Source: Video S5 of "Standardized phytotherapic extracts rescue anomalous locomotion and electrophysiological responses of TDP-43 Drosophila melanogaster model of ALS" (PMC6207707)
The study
The authors use RNAi driven by D42-GAL4 to lower TBPH, the fly homolog of TDP-43, in motoneurons. They test adult males, with or without plant extracts in the food, for climbing, activity, sleep, flight-muscle electrophysiology and response to volatile anaesthetics.

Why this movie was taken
It belongs to a set filming flies of different genotypes and treatments given diethyl ether or chloroform. This one is listed as TDP-43 knockdown flies treated with Withania somnifera extract (Wse; the study's dose is 0.1% w/w in food during adulthood) and given ether. The frames carry no labels; the supplement list assigns S5 to Wse and S6 to Mucuna pruriens extract (Mpe), while the main text cites the two videos together without saying which is which. Single-panel, ordinary colour video of whole flies; no fluorescent marker. Fly age, time of ether delivery, frame rate and scale are not given. 749 frames, about half of them distinct, so many are repeats.

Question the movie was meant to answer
How do treated knockdown flies behave after ether, and do any body parts move, which ones, and how?

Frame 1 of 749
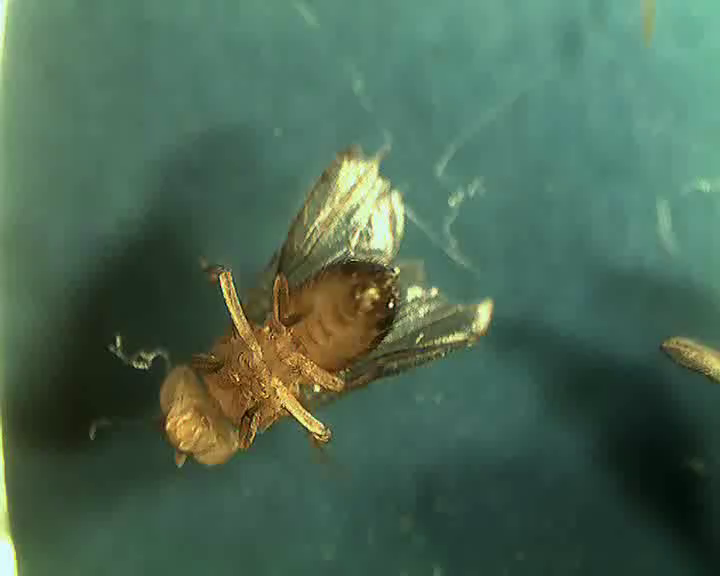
The system is an adult fly's motor circuit. Motoneurons in the thoracic ganglia drive the leg and flight muscles through glutamatergic synapses, and other motoneurons serve the proboscis and abdomen. Central circuits normally alternate flexors and extensors, and a fly on its back quickly rights itself. Here D42-GAL4 drives RNAi against TBPH, an RNA-binding protein that in other fly work maintains neuromuscular synapses (PMC7334854) and, in larvae, the rhythm and coordination of motor bursts (PMC5692131). Ether broadly depresses neural activity, probably through several ion channels and synaptic steps, so a normal fly should lose posture and coordinated movement. The test is whether knockdown motoneurons, after Withania feeding, fall quiet too or keep firing and move particular body parts.

The fly has apparently lost posture and righting: it lies ventral side up with its wings splayed beneath it and no leg planted. Its forelegs are folded near the head, its middle legs stick out to either side of the thorax, and its hind legs are folded along the flanks of the abdomen. The dark, blunt abdominal tip fits a male. Bent legs could reflect active flexor drive or simply the passive resting position of relaxed joints, and one frame cannot separate these. It also cannot show tremor, proboscis movement or depth of anaesthesia. Only movement in later frames, confined to particular appendages while the body stays put, would point to persisting motor output.

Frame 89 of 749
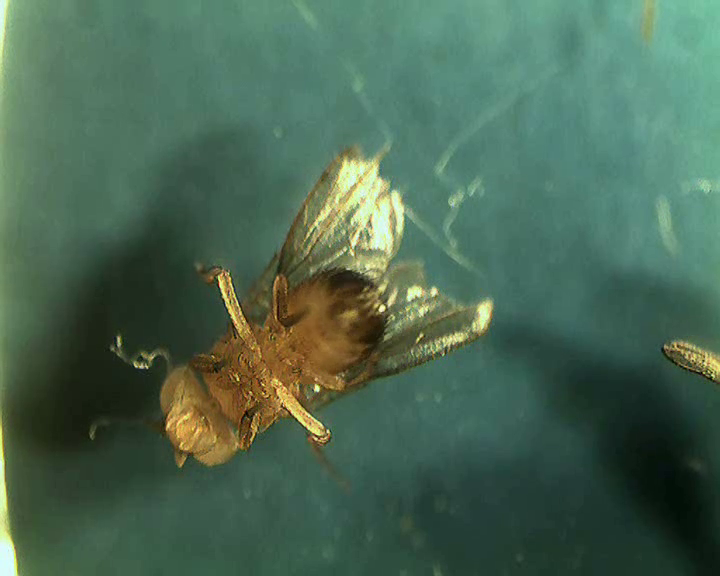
Ether has not silenced all of this fly's motor output: its abdomen and the hind leg beside it move while it remains on its back without righting. The abdomen shortens slightly and recovers before mid-interval, then stretches to its longest. Near the end it shortens in steps, with a brief partial recovery, until its tip is drawn well toward the thorax. Its bristles and segment bands smear while the head, thorax and wings stay sharp and in place, so the movement is local and fast relative to the exposure rather than a shift of the whole fly.

Probably, motoneurons in the abdominal part of the ventral nerve cord are firing bursts into the segmental body-wall muscles. Abdominal pumping for ventilation could look similar, and one small and one large contraction cannot establish a rhythm.

The hind leg's distal part shifts along the wing early and later leaves it several frames before the large contraction begins. A leg that moves first is unlikely to be simply pushed by the abdomen, so its own thoracic motoneurons are probably active. The other legs largely hold their posture. Without a control, neither knockdown nor Withania can be credited.

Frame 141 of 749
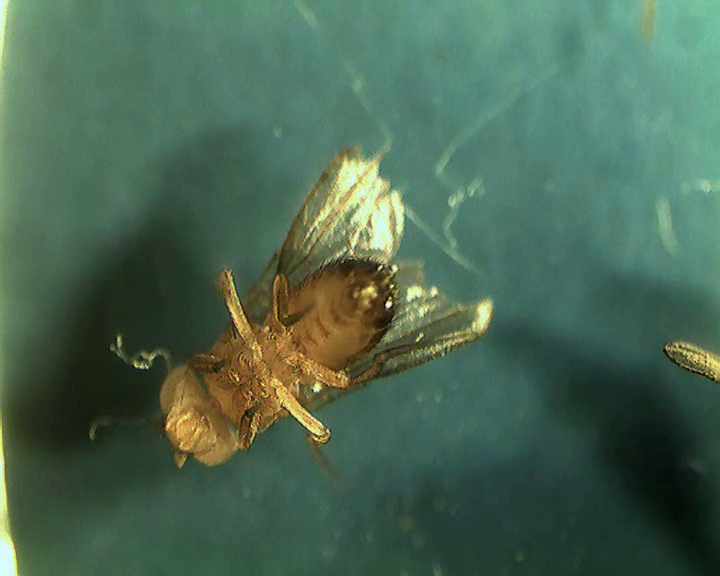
The abdominal muscles now let go, but not in one smooth release. The abdomen stays shortened briefly, then its tip springs back about two thirds of the way almost as fast as it was drawn in. A second, smaller shortening follows, after which it lengthens until its ventral segment marks spread and sharpen. The contraction was therefore a reversible burst with at least one aftershock, not a lasting spasm. Probably motoneuron firing stops and restarts while hemolymph pressure and elastic cuticle push the body wall back out.

Both middle legs, which stick out to either side of the thorax and touch no part of the abdomen, jerk slightly and soften during that second shortening. This paired movement is better explained by a volley reaching thoracic and abdominal motoneurons together than by a mechanical push. At the end the middle leg on the side away from the unfolding hind leg swings its distal part out of view on its own, so the two middle legs can also act separately.

The hind leg beside the abdomen unfolds early, its distal part coming to lie tailward along the wing. Head, thorax and wings stay put, and the fly makes no righting attempt.

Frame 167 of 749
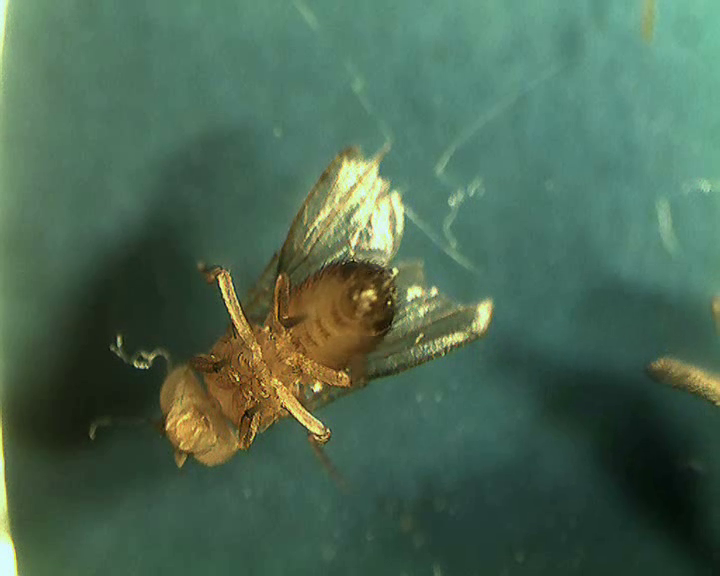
This fly's motoneurons still drive separate appendages while the abdomen rests between contractions. The middle leg held clear of the abdomen swings its distal part back into view within the first third of the interval and keeps it out, while the abdomen stays extended. Leg movement without abdominal movement supports local thoracic motor output, though relaxation of joint muscles could also cause this return.

The hind leg's distal part leaves the wing briefly in mid-interval while the abdomen lies fully extended and sharp, then comes back. A push from the abdomen cannot easily explain that, so a leg flexion of its own is likely. Near the end it disappears from the wing again, and this time the adjoining abdominal flank smears although the abdomen barely changes length; the leg may be brushing the flank, or one volley may be reaching both. The head, thorax and wings stay put, so coordinated righting is still absent.

A bristly structure beyond the wing tip, perhaps a second fly's leg, also shifts and blurs late. If so, a neighbour is moving too, but its body is out of view.

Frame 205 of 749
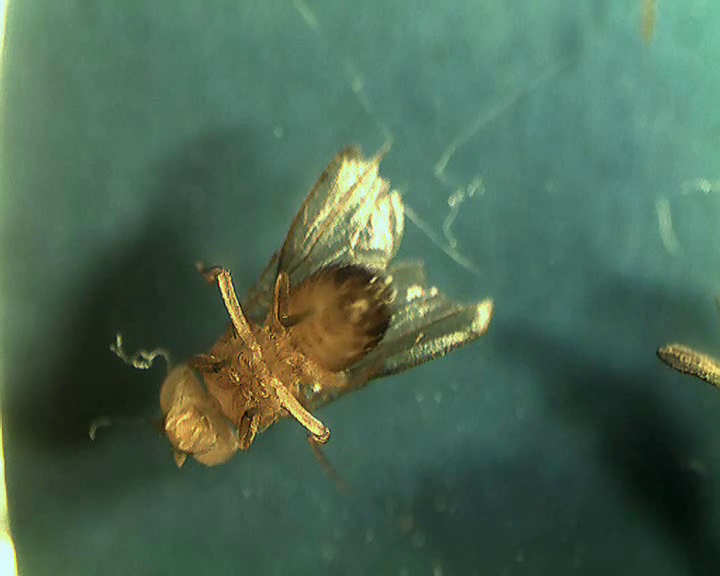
The abdominal motor bursts recur, and the first one recruits both middle legs. Early in the interval the abdomen shortens and its tip and bristles smear, while the middle legs on both sides of the thorax jerk and blur in the same few frames. The abdomen is sharp and extended again by mid-interval, and by the end it shortens once more with its segment bands and bristles blurred. Each contraction draws the tip in by less than half as much as the first large one.

Motoneurons in the abdominal part of the nerve cord are probably still firing intermittently, each burst twitching the body wall before it springs back. The middle legs do not touch the abdomen and the thorax between them stays still, so a volley shared across thoracic and abdominal motor pools is more likely than mechanical coupling. The last burst leaves the middle legs still but blurs the hind leg beside the abdomen, so which legs join in varies. Recurrence makes rhythmic pumping more plausible, but the spacing is uneven.

The head, thorax and wings hold still, so righting is still absent. The bristly structure beyond the wing withdraws slightly as another part near it leaves view. Their joint retreat favours a second fly moving, though its body remains unseen.

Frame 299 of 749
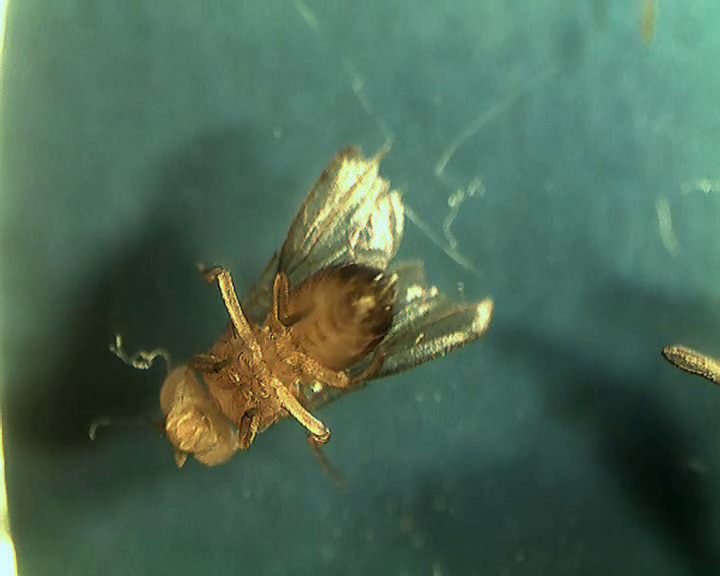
The abdominal motor circuit alternates quiet spells with brief bursts, and the middle legs also fire. After the last contraction the abdomen springs back early. Within the first third it shortens quickly once more, and both middle legs blur and draw in during the same few frames; all three recover almost at once. This is another brief volley that probably reaches thoracic and abdominal motoneurons together, since these legs do not touch the abdomen.

Soon afterwards the middle leg on the side away from the near hind leg tucks its distal part out of view for several frames and puts it back, while the abdomen stays sharp and still. That leg can therefore be driven alone. A long quiet spell follows, with crisp segment marks and bristles. At the end the body wall blurs again, with slight shortening at the tip, and the hind leg's distal part leaves the wing slightly before it. Such uneven pauses fit intermittent firing better than steady ventilatory pumping.

The head and thorax stay still, so motor output remains local and righting is absent. The probable neighbour's leg also shifts in and out slightly, but not clearly in time with these bursts.

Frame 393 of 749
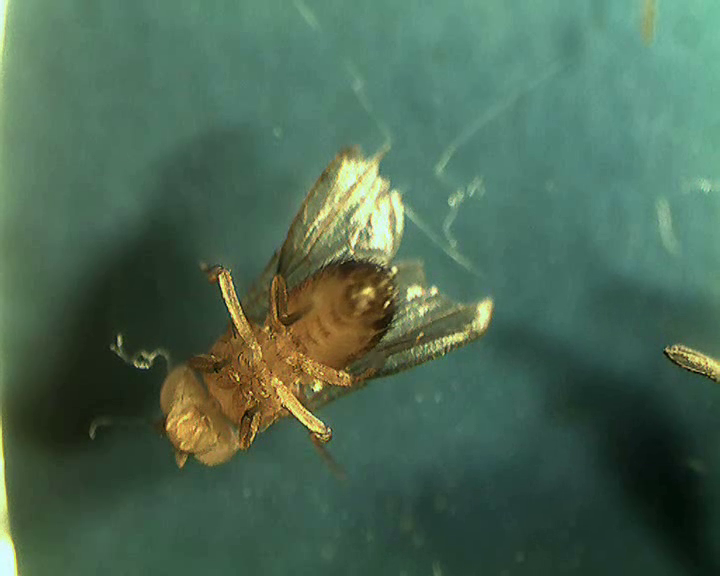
The abdominal motor circuit fires a strong burst after midway, larger than the previous few. The abdomen first springs back from the last burst, and the hind leg's distal part returns to lie along the wing. Later the hind leg draws in, and the abdomen then shortens abruptly with smeared bristles, by more than half as much as in the first large contraction. It recovers gradually, and the hind leg re-extends only once the abdomen has nearly regained its length. The other hind leg, folded by the opposite flank, also shifts outward at the contraction, perhaps pushed by the broadening flank.

At the end the hind leg draws in and blurs again while the abdomen barely changes. The leg can therefore flex without a large abdominal contraction, which weakens a passive push and favours brief volleys from its own thoracic motoneurons, probably sharing some central drive with the abdomen.

Both middle legs make small jerks, once before the strong burst and once during recovery from it. Head, thorax and wings hold still, so ether still leaves posture and righting suppressed while local motor output persists. The probable neighbour's leg blurs once while this fly is sharp, arguing against a shared vibration. These movements alone cannot show whether TBPH loss or Withania alters ether sensitivity.

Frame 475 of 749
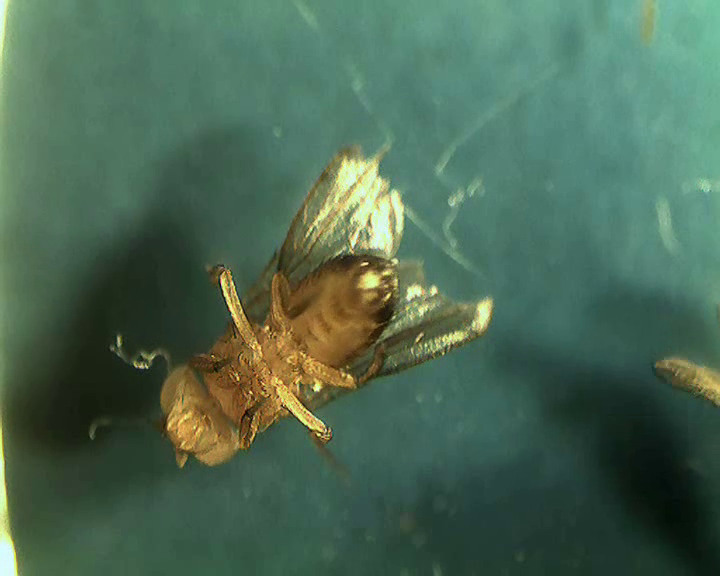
Both hind legs now sweep together with the abdomen, the widest leg movement so far. The near hind leg's thick proximal segment first swings away from the abdomen, and the abdomen then shortens as its bands and bristles smear. At the same time the other hind leg, folded by the opposite flank, blurs and leaves its place. The near leg next swings in against the abdomen and stays there. A second bilateral sweep follows before the abdomen has recovered: both hind legs smear in the same frames and settle into new positions.

Probably, strong volleys reach the thoracic motoneurons of both hind legs and the abdominal motoneurons nearly together, moving joints close to the body and not only the distal leg. During the second sweep the abdominal tip hardly moves while both legs blur, so the abdomen is unlikely to be pushing them; the legs may instead be shaking the flanks. The middle legs stay nearly still, so the drive is now concentrated toward the rear.

The abdomen then lengthens gradually, and at the end its tip lifts outward with softened bristles. This could be recovery or active extension. The probable neighbour's leg also advances and blurs, but this fly's head and thorax stay sharp, arguing against a shared vibration. The fly still makes no righting attempt.

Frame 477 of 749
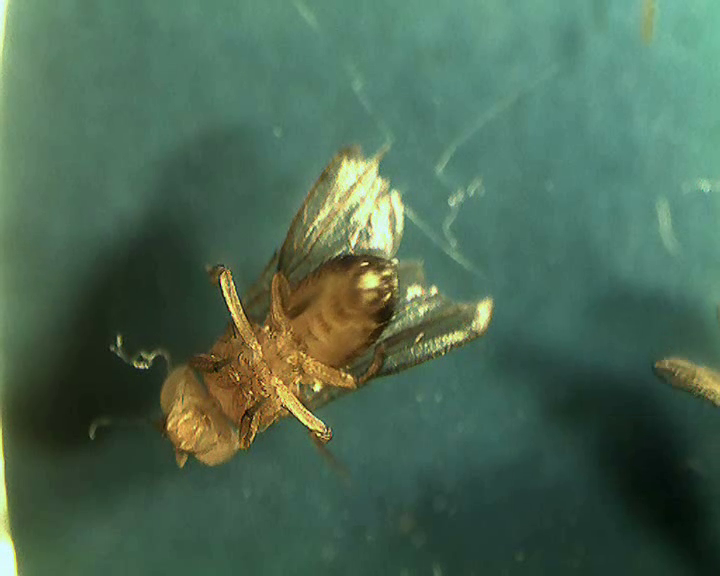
The fly's motor system shows no visible change over these two frames. The abdomen keeps the lengthened shape with its tip lifted, the hind leg's distal part still lies along the wing, and the opposite leg, head, thorax and wings hold their positions. The probable neighbour's leg is also where it was.

Because many frames in this movie are repeats, this may be nearly the same instant, so the stillness cannot be read as the abdominal motoneurons falling silent. Nor does it settle whether the abdomen is held out by muscle activity or by hemolymph pressure and elastic cuticle after the last burst. A slow settling of the tip in later frames would favour passive recovery, whereas another abrupt shortening would mean that intermittent firing continues.

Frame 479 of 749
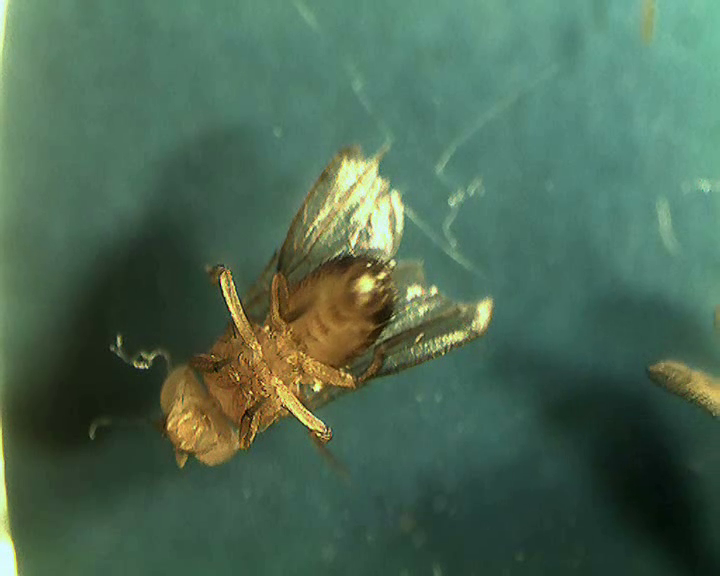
The abdomen of this fly moves again after the apparent pause, so its body wall has not gone quiet. Within two frames the lifted tip draws in slightly, its segment bands and surface marks shift, and the bristles along its margin become softly fringed. This quick change could be a small new volley from abdominal motoneurons or the first step of elastic recoil from the lengthened posture. It is too slight to choose between them. The hind leg's distal part stays along the wing and the opposite leg holds still, so the abdomen can move here without visible leg recruitment.

The probable neighbour moves more clearly: its bristly leg advances toward this fly, while another part enters view beside it. Joint movement suggests a larger limb or body shift in that animal, active or passive. This fly's head, thorax and wings stay fixed, arguing against a shared vibration, and it makes no righting attempt.

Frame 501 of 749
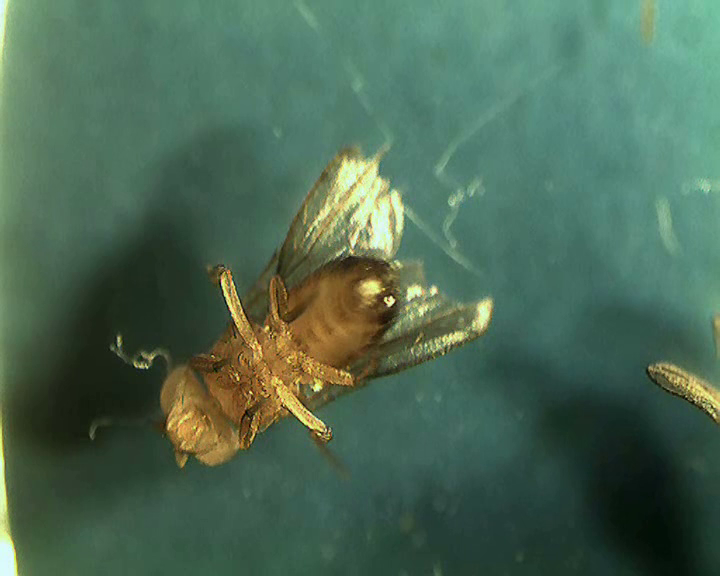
The hind leg fires first and the abdomen follows at the end of a brief rest. After the small twitch at the start, the abdomen holds nearly the same length while its bristles and segment bands mostly sharpen. Then the hind leg's distal part, which had stayed along the wing, smears and leaves it while the abdominal bands are still fairly sharp. Only after that does the body wall blur, and its tip moves slightly outward rather than shortening.

Because the leg moves before the abdomen, a push from the abdomen is an unlikely cause of the leg movement; a brief volley in thoracic leg motoneurons, reaching abdominal motoneurons slightly later, is more probable. This sudden movement favours continued intermittent firing over slow elastic settling. The middle legs, the other hind leg, head, thorax and wings stay still, and righting remains absent.

The probable neighbour's leg sharpens early and then holds its advanced position, including through this fly's final burst. Its movement was therefore a separate, quick shift to a new posture, sustained by muscle tone or simply by passive rest.

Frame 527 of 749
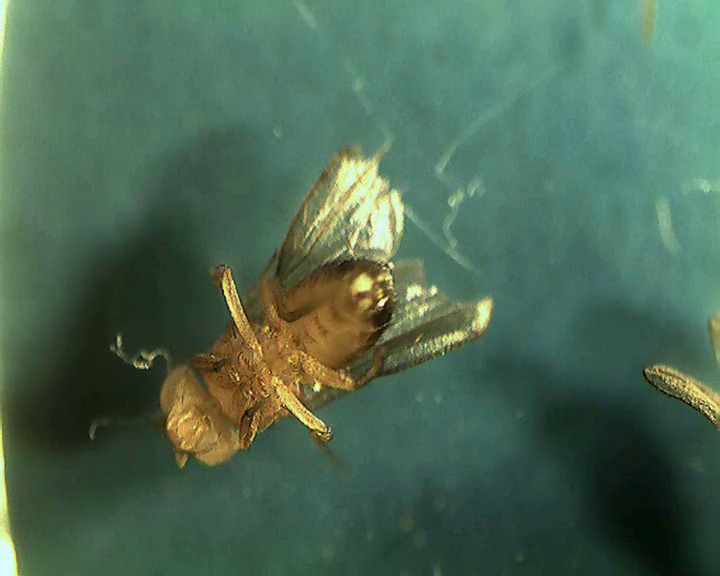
The motor circuits of the abdomen and both neighbouring legs fire again, in sequence rather than together. After the last burst, the abdomen regains crisp bristles and segment bands, and the hind leg's distal part returns along the wing and rests there. That distal part then briefly disappears and comes back while the abdomen scarcely changes, another sign that its thoracic motoneurons can act without a large abdominal contraction.

At the end, the abdomen shortens and narrows slightly as its tip draws in, and the bent leg by its opposite flank smears while the hind leg stays out along the wing. This repeats the earlier alternation of sides. Probably, intermittent volleys reach different motor pools from one burst to the next, although the shrinking abdomen could be moving the leg it touches.

The probable neighbour's leg edges forward slightly at the end, but this fly's head, thorax and wings stay fixed, and it does not right itself.

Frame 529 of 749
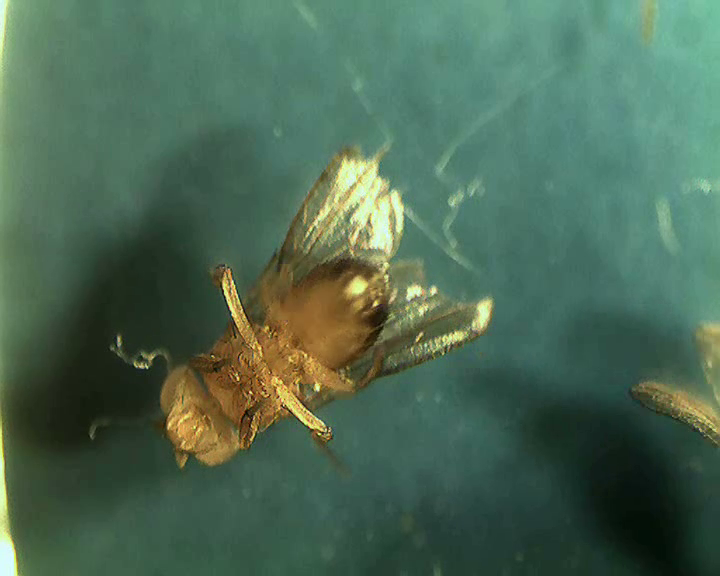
The fly's abdominal burst continues: the body wall contracts further instead of springing back. Within two frames the abdomen draws in and rounds up, its ventral bands and bristles smear, and the bent hind leg by its opposite flank fades into the blur. The near hind leg keeps its distal part along the wing, but its thick proximal segment softens and edges outward, so it is joining in at a joint nearer the body rather than being spared. Probably, abdominal motoneurons are still firing into the segmental muscles, with both hind legs either driven by their own thoracic motoneurons or dragged by the flanks they touch.

The probable neighbour moves in the same step. Its bristly leg and the paler part beside it advance together toward this fly, which suggests a larger limb or body shift, active or passive, rather than one joint flexing. The two animals' movements coincide here, but this fly's head, thorax and wings remain sharp and fixed, so a shared jolt is unlikely, and one coincidence does not show a link. Righting is still absent.

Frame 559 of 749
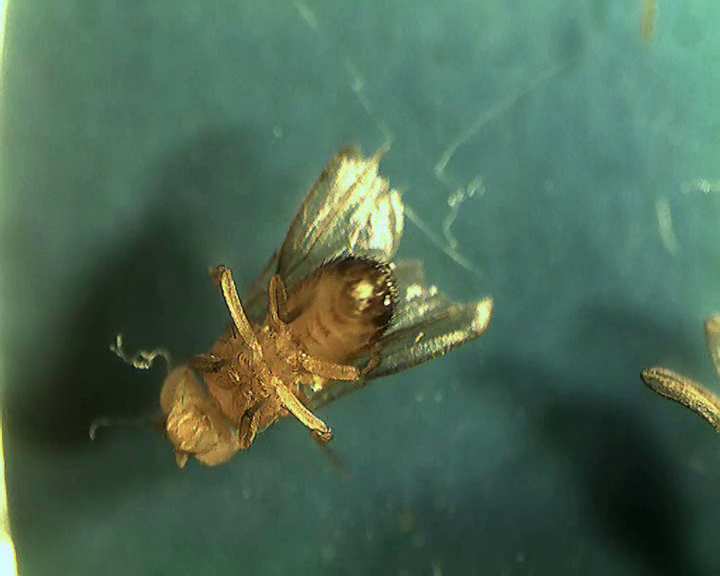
The abdominal burst deepens before it subsides, and the near hind leg sweeps repeatedly with it. The abdomen first shortens and rounds further, while that leg's thick proximal segment smears and swings in against the flank over several frames. The other hind leg, which had vanished into blur, reappears while the near one is still moving. This staggered end suggests that motor pools on the two sides are not switched off in step, although the near leg could partly be following the flank it touches.

Both legs are then sharp and nearly still, the near one resting closer to the abdomen than before. The abdominal bands and bristles sharpen as the tip moves steadily out, and by the end the abdomen has regained about its pre-burst length. The shortening took only a few frames and the lengthening many more, which fits quick muscle contraction followed by slower elastic and hemolymph-driven refilling. Head, thorax and wings stay fixed, and righting is absent.

The probable neighbour's leg holds its advanced position, then blurs and withdraws in quick steps late on, as the paler part beside it retreats too. Such abrupt withdrawal suggests another motor twitch rather than slow relaxation.

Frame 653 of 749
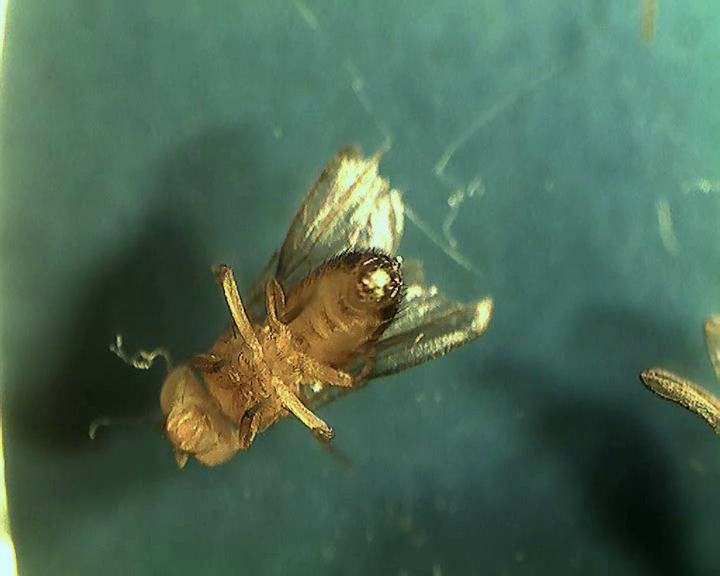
The abdominal and hind-leg motor circuits fire a strong combined burst, then the abdomen extends further than at any earlier time. First the abdomen lengthens a little, its tip turning outward. The near hind leg's thick proximal segment then smears, and as the leg swings in against the flank its distal part leaves a faint arc while the abdomen shortens and broadens with smeared bands and bristles. As in the earlier bilateral sweeps, the volley probably reached motoneurons moving a joint near the body. A sweep that wide is hard to explain as a push from the abdomen. Head and thorax are nudged only very slightly, probably by the sweep itself.

The leg stays against the flank briefly before returning to the wing. The abdomen re-extends and turns its tip outward abruptly a second time, which suggests active muscle work and not only recoil. The tip then turns gradually inward as bristles and bands sharpen, but the abdomen remains long. Low residual tone or hemolymph pressure could hold it there. Near the end the hind leg's distal part softens again, a small twitch without abdominal shortening.

The other hind leg shifts only slightly, the middle legs and wings stay nearly in place, the probable neighbour barely shifts, and righting is absent.

